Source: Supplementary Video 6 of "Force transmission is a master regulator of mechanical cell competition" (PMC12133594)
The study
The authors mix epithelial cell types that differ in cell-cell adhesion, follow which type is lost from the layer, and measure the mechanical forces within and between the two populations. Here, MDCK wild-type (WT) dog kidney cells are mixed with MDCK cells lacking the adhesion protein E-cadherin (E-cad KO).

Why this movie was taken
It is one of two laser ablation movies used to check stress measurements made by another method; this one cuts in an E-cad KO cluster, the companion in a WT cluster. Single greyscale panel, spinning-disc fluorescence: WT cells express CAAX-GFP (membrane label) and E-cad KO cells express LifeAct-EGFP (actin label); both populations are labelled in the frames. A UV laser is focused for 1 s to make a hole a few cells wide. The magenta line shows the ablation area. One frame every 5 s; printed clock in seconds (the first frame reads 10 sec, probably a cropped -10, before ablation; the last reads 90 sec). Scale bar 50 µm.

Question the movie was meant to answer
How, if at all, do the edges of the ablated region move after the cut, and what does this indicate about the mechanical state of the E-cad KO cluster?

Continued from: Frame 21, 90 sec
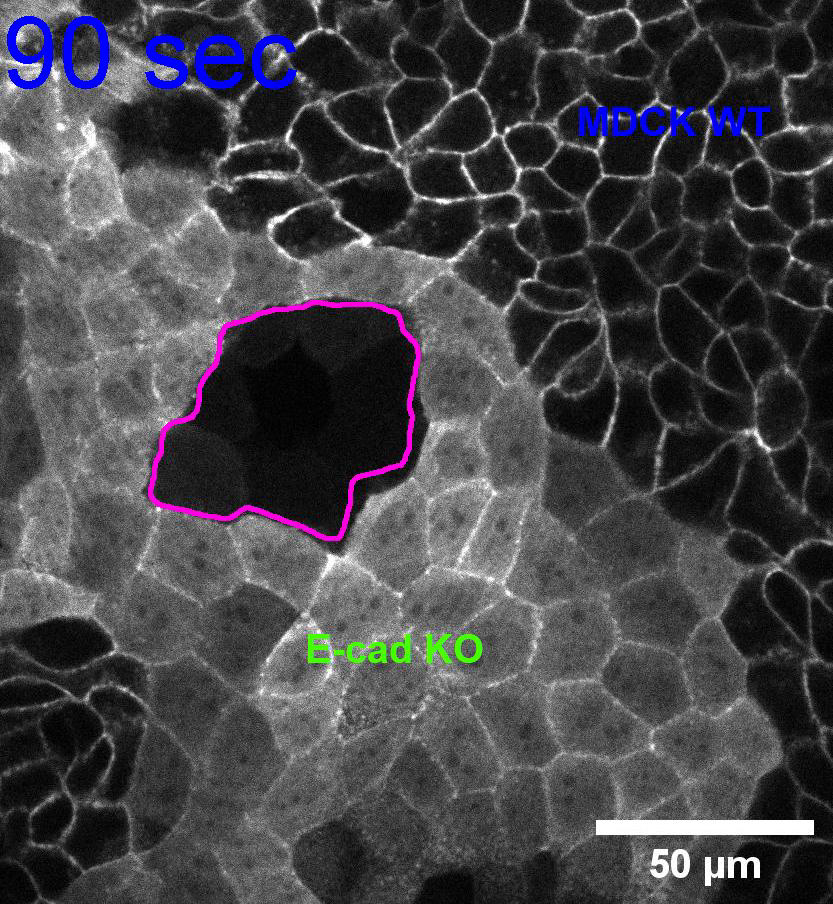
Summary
In this confluent layer, E-cad KO cells stay joined to each other and to their WT neighbours, and any stress they carry is balanced across junctions, cortex and substrate. The cluster is still at -10 s (printed "10") and -5 s. By 0 s the laser has killed about eight KO cells over 55–60 µm. Their LifeAct signal is gone, but faint polygonal remnants stay in place.

The surviving tissue steps outward by only 0.1–0.3 µm at the cut. Narrow gaps then open beyond the outline, mainly at the inner-corner cell and its smaller neighbour, and widen steadily: about 1.4 µm at 20 s, 2.2 µm at 50 s and nearly 4 µm at 90 s, still growing. The tissue behind these edges hardly moves. On the side where a thin KO strip separates the wound from the nearest WT cells, little gap opens, but strip and WT border shift outward together by about 1 µm, partly in the first 10–20 s. Meanwhile, LifeAct brightens around nuclei in the few cells bordering the inner corner from 5 s, and some of their borders dim. The response fades by about 35 s in one cell and between 50 and 90 s in another, and is still visible in a third. No actin cable or protrusion marks wound closure.

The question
The movie answers this partly. The cut edges of the KO cluster move outward, slowly and unevenly, and nowhere clearly inward. Comparing 0 s with 65 and 90 s shows this best. The direction favours net tension in the cluster and gives no support for compression. In the companion movie, the cut WT cluster shows no comparable outward gap, and on one side its tissue moves slightly inward, by up to about 0.7 µm at 180 s, so the two populations differ in the direction expected if KO cells are the more tensile. The displacement is small, and friction and dead-cell remnants can slow recoil, so it does not measure stress. Wounded cells retracting their edges could explain much of the largest gap. One cut per population cannot establish its general state.

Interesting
1. A few bordering KO cells form perinuclear LifeAct rims within 5 s while some of their borders dim. This could be a calcium-triggered, INF2-dependent actin reset (PMC5140269) that works without E-cadherin. I am fairly confident in the rims, since focus stayed steady elsewhere, less so in the mechanism. Calcium imaging and INF2 depletion would test it.

2. The widest retreat occurs in the cells that made these rims, on the side farther from the nearest WT border, and the inner-corner cell's edge starts to pull back at about 45–50 s, as its rim begins to weaken. Injury may drive their retraction, but tension or adhesion may also differ locally. The asymmetry is clear, its cause is not. Repeated cuts at set distances from the interface, with traction maps and myosin inhibition, would separate these.

3. KO cells stay joined around the wound, and no tear spreads. Other cadherins or tight junctions probably carry the load, although weak recoil may test those contacts only gently. The cohesion is clear, the molecules are a guess. Staining for cadherin-6 and ZO-1, then depleting each before stretching or cutting, would test this.

